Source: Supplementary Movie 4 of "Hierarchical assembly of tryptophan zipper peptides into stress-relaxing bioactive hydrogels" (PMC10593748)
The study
The authors make hydrogels from a short synthetic tryptophan zipper peptide (Trpzip) and test them as a matrix for cells and organoids, with Matrigel as the comparison.

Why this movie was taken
It is one of four films of a forskolin assay comparing matrices (Matrigel, pure Trpzip, Trpzip with low or high laminin), used to assess epithelial polarity through organoid size. This one is the low-laminin condition (0.4 mg/mL). The human intestinal organoids come from adult stem cells of a cystic fibrosis participant homozygous for the DF508-CFTR mutation. They were cultured for 6–7 days; the methods say they were then seeded in small Matrigel droplets for the assay. Forskolin (5 µM) and the CFTR modulator Trikafta were added together to correct and activate the CFTR channel. Single brightfield panel, no colour marker. The paper states 10 min intervals for 90 min; a clock reading 01:00, probably h:min, is on the last usable frame, and the first has none. Scale bar 200 µm.

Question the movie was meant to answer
Do the size and shape of the organoids change after CFTR activation, and if so, how and when?

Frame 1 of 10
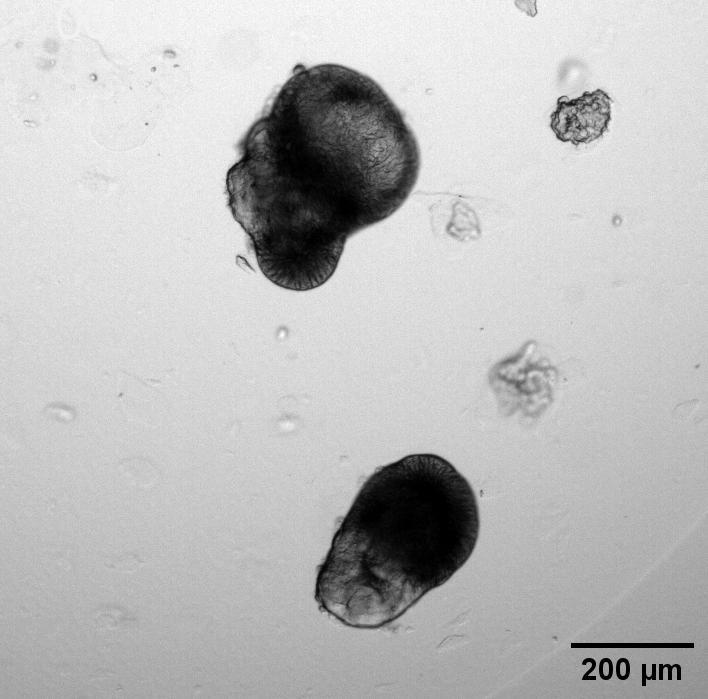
These human intestinal organoids are closed epithelial sacs around a lumen. If polarity is normal, with apical membranes facing inward, forskolin should raise cAMP and PKA should phosphorylate apical CFTR. Chloride and bicarbonate would then enter the lumen, sodium and water would follow, and the sac would swell. DF508-CFTR mostly misfolds and is degraded before reaching the membrane. Trikafta's two correctors (elexacaftor, tezacaftor) help it get there, and its potentiator (ivacaftor) helps it open. Swelling assays commonly give the correctors 24 h beforehand (PMC10572896), so adding all drugs together with forskolin could delay or limit the response. Swelling would therefore test both channel rescue and inward polarity. An apical-out epithelium would secrete into the surroundings and could shrink, as apical-out pancreatic duct organoids do with forskolin (PMC10307727).

At the start, two large organoids, roughly 380 and 330 µm along their long axes, have continuous outlines, consistent with intact epithelium. The upper one is multilobed: its large lobe has a paler face, one flank is thin and scalloped, and its small bud shows radial striations, probably the lateral borders of tall columnar cells. The lower one has a similarly striated, dense end and a more translucent end, where the wall is probably thinner or the lumen clearer. The dark interiors suggest thick tissue or lumens packed with shed cells and mucus, so little clear fluid is evident. Nearby small, crumpled bodies are probably collapsed organoids or fragments. Polarity cannot be confirmed from brightfield alone.

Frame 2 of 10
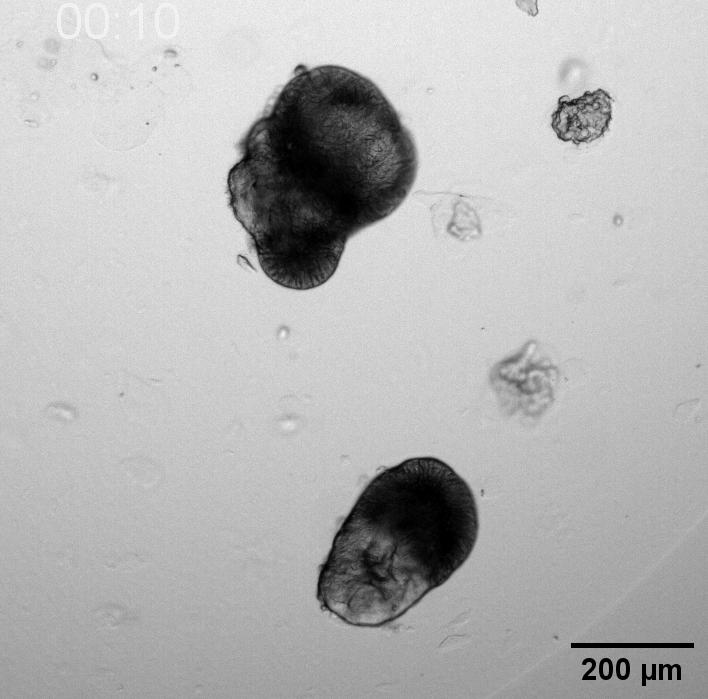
Ten minutes in, both large organoids are already slightly smaller, so any CFTR-driven secretion into the lumen is outweighed by whatever is removing volume or tightening the wall. The upper one has lost about 3% of its projected area and the lower about 4%, while a crumpled fragment beside them keeps its size within 1%. The loss is uneven: the upper organoid's large lobe and the lower one's dense end draw in by about 5–7 µm at most, and the upper one's thin flank hardly moves. In the Matrigel film of the same assay, three organoids had already gained roughly 14–28% in area by this time, so a slow drug response alone does not explain the difference.

The interiors change in opposite ways. The lower organoid's translucent region reaches further into its dark part and its inner folds have rearranged, as if its wall or contents were thinning. The pale face of the upper large lobe has darkened, probably because its cells crowd into a thicker layer as the lobe tightens. The radially striated walls remain intact. Net absorption, a leak, contraction or secretion outward from reversed polarity could each shrink the sacs, and one interval cannot separate them.

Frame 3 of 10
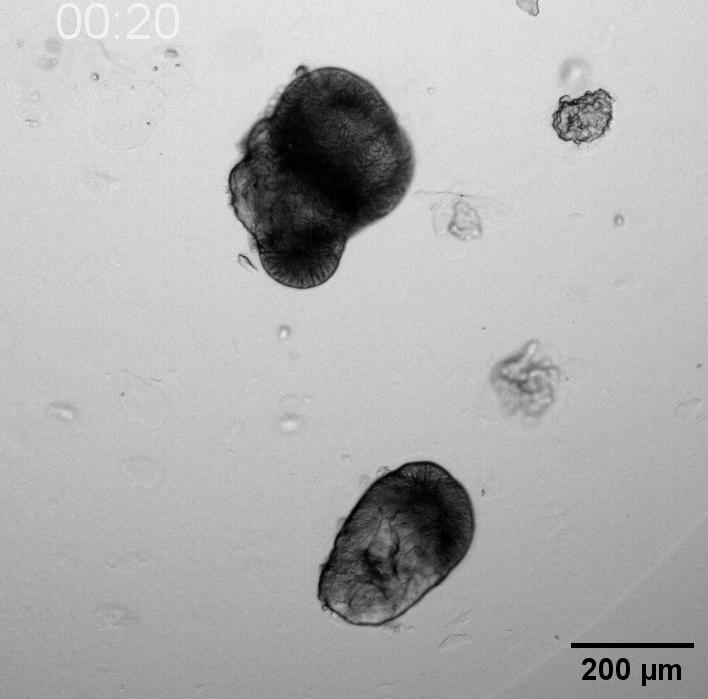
Both large organoids are contracting rather than swelling. The dense end of the lower one has drawn in by about 6–8 µm while its translucent end barely moved, and the upper one's large lobe has retreated by up to about 7 µm. Since the start, the upper has lost about 5% of its projected area and the lower about 9%. The neighbouring fragments kept their size and nearly their position, so the inward movement is real and continuing.

The lower organoid's dark core has receded, revealing folds, a pale central gap and radial striations across more of its wall. Clearing together with shrinkage argues against secreted fluid as the reason for the clearing. The lumen is more likely losing some volume, or the sac is flattening or turning, so that light crosses less material. The upper large lobe has not cleared and looks darker again, so the optical change is not shared.

Net absorption, a leak, epithelial contraction or outward secretion from reversed polarity could each cause this. The continuous outlines argue against gross rupture, but brightfield cannot separate the rest.

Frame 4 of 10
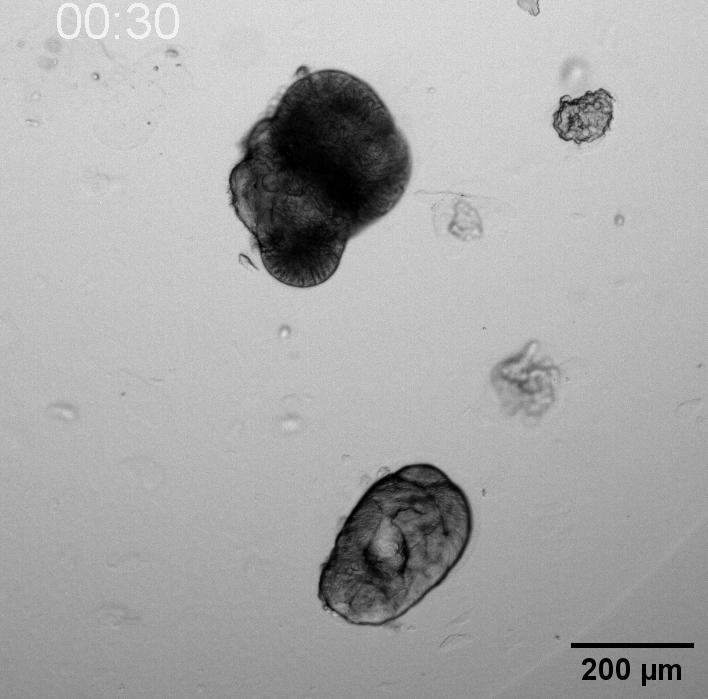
The lower organoid's dense end has been remodelled within ten minutes, with no swelling of the whole sac. Its dark core and the radial striations at its tip are gone, replaced by a translucent, creased wall and a small clear cap, about 80 µm wide, set off by a dark curved border. The tall columnar cells there have probably shortened or spread, or the packed contents have dispersed. Gel debris and fragments nearby stay equally sharp, so a focus shift does not explain it. The outline still drew in by about 4–7 µm at that end and kept its general shape, so gross rotation is unlikely.

One possibility is that the cells lose salt and water and thin, while the pale central opening widens inside a slightly shrinking outline. A small leak or flattening of the sac would also fit, and brightfield shows no direction of flow.

The upper organoid's large lobe also retreated by about 5–7 µm but stays dark, and its bud keeps its striations. Both sacs are contracting, the upper now about 8% and the lower about 11% below their starting areas, but only the lower has cleared widely. Swelling of the outline, the assay's readout, is still absent at 30 min.

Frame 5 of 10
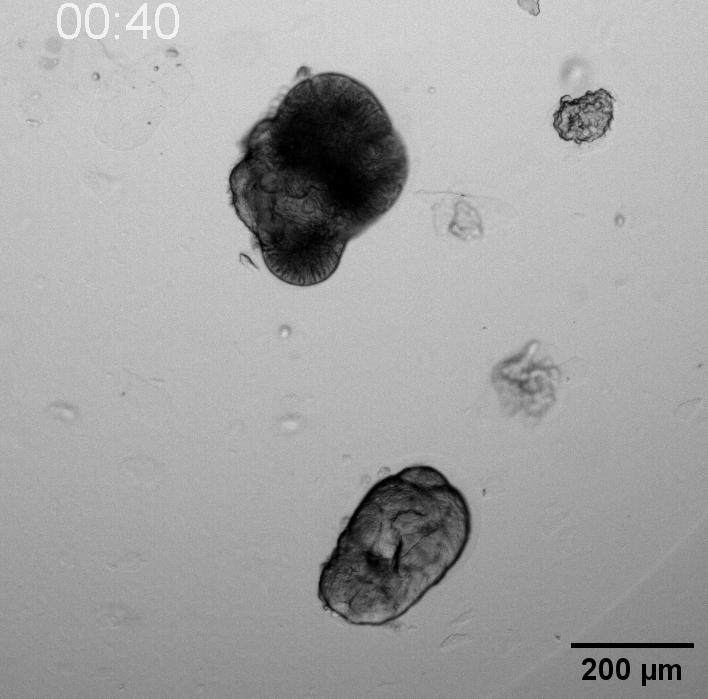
Both organoids are still contracting at 40 min. The lower one now looks more like a sac losing luminal volume than one secreting into its main lumen. The pale opening in its centre has narrowed beside a sharp dark fold, its waist is starting to pinch by about 2–3 µm on each side, and its formerly dense end has drawn in by another 3–4 µm. The walls are probably folding together as fluid leaves or the epithelium contracts. That weakens the idea of a widening lumen. Its tip remains a translucent cap, without the tall striated cells it first had.

The upper organoid has pulled in by about 5–6 µm around its large lobe and by about 2 µm at its bud. Radial striations are sharper along its crown and persist in the bud, so its columnar cells remain tall. Cell shrinkage with wider lateral spaces, or crowding in a tightening wall, could make those borders stand out.

Inside the upper organoid, between its lobes, a rounded body has widened from about 30 to 38 µm, and a second, about 23 µm, now has a visible rim. They may be small closed lumens filling with fluid, or structures coming into view as the tissue thins. Net absorption, leak, contraction and outward secretion all remain possible for the outer sac, which shows no swelling.

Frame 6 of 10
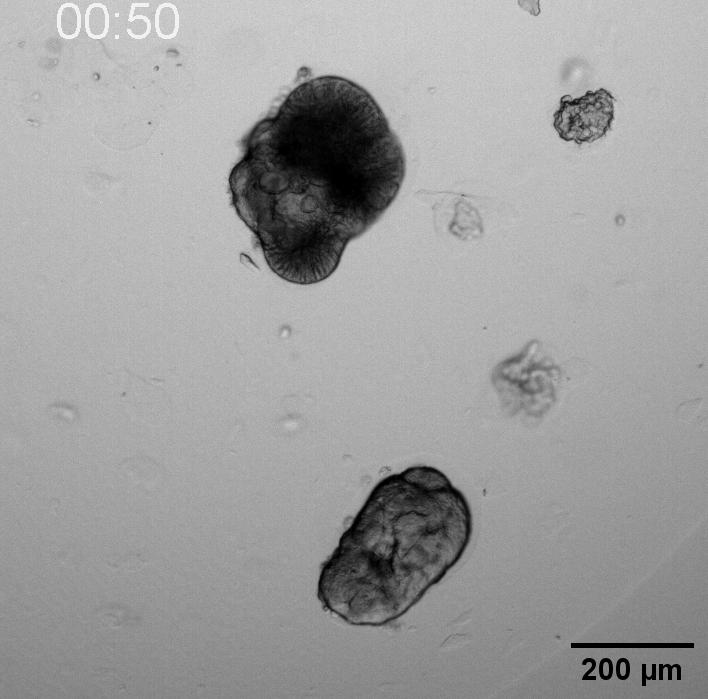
The two organoids are now behaving differently: the upper one keeps contracting, while the lower one has nearly stopped. The upper large lobe draws in by roughly another 5 µm along its crown and outer side, its bud by about 3 µm, and its thinner opposite flank stays in place. Radial striations now line more of that lobe's wall, so its columnar cells stay tall and ordered as the sac tightens. This fits loss of volume, or contraction, rather than epithelial breakdown.

Between the lobes, the interior has cleared around two rounded bodies. Both are larger than ten minutes ago: one has widened from about 38 to 48 µm and the other from about 23 to 26 µm. They are probably small closed lumens or cysts, and fluid may be collecting in them even as the whole organoid shrinks; a curved body moving into the focal plane would also appear to widen. Surrounding fragments keep their sharpness, so the microscope's focus has not obviously shifted.

The lower organoid's end no longer retreats, and its area falls only about 1–2%. Its waist still narrows by about 3 µm on each side, so the sac is becoming more notched. Its sharp fold has softened and the pale opening has nearly closed, consistent with walls settling together. At 50 min, rescued inward secretion still produces no swelling of either outline.

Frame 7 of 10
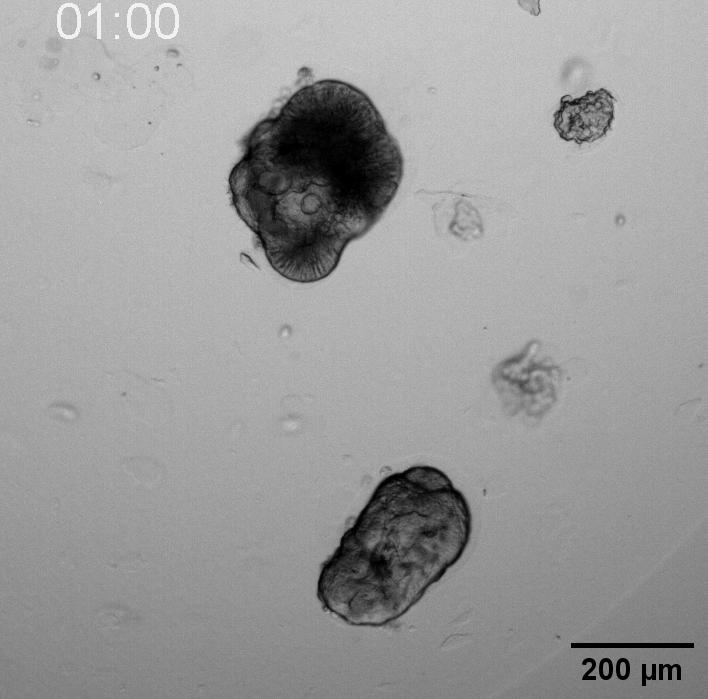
The upper organoid is still tightening at one hour, now about 17% below its starting area, and its large lobe is drawing in unevenly. The crown retreats by about 6 µm, the outer side by about 4 µm and the bud tip by about 3 µm, while the thin opposite flank holds. A shallow groove is more evident between crown and outer side, as expected if a sac loses volume and its wall settles into separate thick, crypt-like folds; local contraction would also fit. Radial striations remain clear along the crown and bud, so the tall columnar cells keep their order, although the bud has begun to turn translucent.

The interior between the lobes is clearer again, and the two rounded bodies keep enlarging. The smaller has grown from about 26 to 31 µm across with a sharp rim, and the larger from about 48 to 52 µm. Steady widening inside a shrinking organoid suggests closed inner lumens filling with fluid. That would point to secretion into enclosed spaces while the outer sac loses volume, but brightfield cannot show which membrane faces them, and movement into focus is not excluded.

The lower organoid's contraction has plateaued about 16% below its starting area, with only slight further narrowing at its waist. It has not reversed into CFTR-driven swelling.

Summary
In an intestinal organoid with apical membranes facing the lumen, forskolin raises cAMP, PKA opens CFTR, and chloride secretion draws water inward, so the sac swells. DF508-CFTR must first be corrected and potentiated by Trikafta. Here neither large organoid swelled; both contracted from the first ten minutes. The upper one tightened steadily to 60 min, from roughly 375 × 320 to 335 × 290 µm, about 17% less projected area. Its thick lobe and bud retreated and its thin flank held; striated columnar walls and a groove stood out by 50–60 min. The lower one shrank from roughly 290 × 270 to 265 × 255 µm, about 16% less area, mostly by 40 min; its end then stopped while its waist narrowed a little more. Its dark core cleared gradually at first, then abruptly between 20 and 30 min. Inside the upper organoid, two rounded bodies enlarged from 40 to 60 min. A neighbouring fragment kept its area within 1%, so drift or magnification does not explain the shrinkage. Net absorption, leak, contraction or outward secretion could each cause it.

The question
Largely answered for size, shape and timing. Shrinkage is measurable at 10 min (frame 2; about 3–4% of area), progresses in both, plateaus in the lower organoid after 40–50 min and continues in the upper one at 60 min (frame 7). The file runs on to 90 min: the upper organoid reaches about 23% below its starting area, the lower stays near 16%, and neither outline swells. The upper becomes more lobed; the lower becomes notched at its waist. In matched films, Matrigel organoids gained roughly 14–28% in area by 10 min and one in high laminin about 70% by 90 min, whereas two in pure Trpzip lost about 7% and 15%. Slow correction alone is therefore an unlikely reason for the missing swelling. Shrinkage fits outward secretion from an apical-out epithelium; forskolin shrinks apical-out pancreatic duct organoids, and a CFTR inhibitor abolishes it (PMC10307727). This movie has no untreated or CFTR-inhibited organoids and no polarity marker, so it cannot prove that cause, and only two large organoids are visible.

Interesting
First, the upper organoid retracts along its thick columnar lobe and bud while its thin flank stays put (confident). Crypt-like regions may lose fluid or contract more, or the thin flank may be anchored to gel. Tracking gel beads, with blebbistatin to block myosin, would separate these.

Second, the lower organoid clears abruptly between 20 and 30 min, and its shrinkage soon plateaus (timing confident, cause uncertain). It may have vented packed lumen contents through a small leak, or flattened in depth. Dextran injected into the lumen, with confocal stacks, would show loss or retention.

Third, rounded bodies inside the upper organoid widen from about 38 to 52 µm and from 23 to 31 µm between 40 and 60 min, while the outer sac shrinks (widening confident, nature uncertain). They may be closed inner lumens receiving secretion, or cysts moving into focus. Confocal stacks with ezrin and ZO-1 staining would show which membrane faces them and settle outer polarity.

Fourth, radial striations spread along the upper lobe as it tightens (moderately confident). Cells losing salt and water would widen their lateral spaces, whereas crowding would heighten cells at constant volume. A membrane dye with cell-volume measurement, with and without a CFTR inhibitor, could distinguish them.

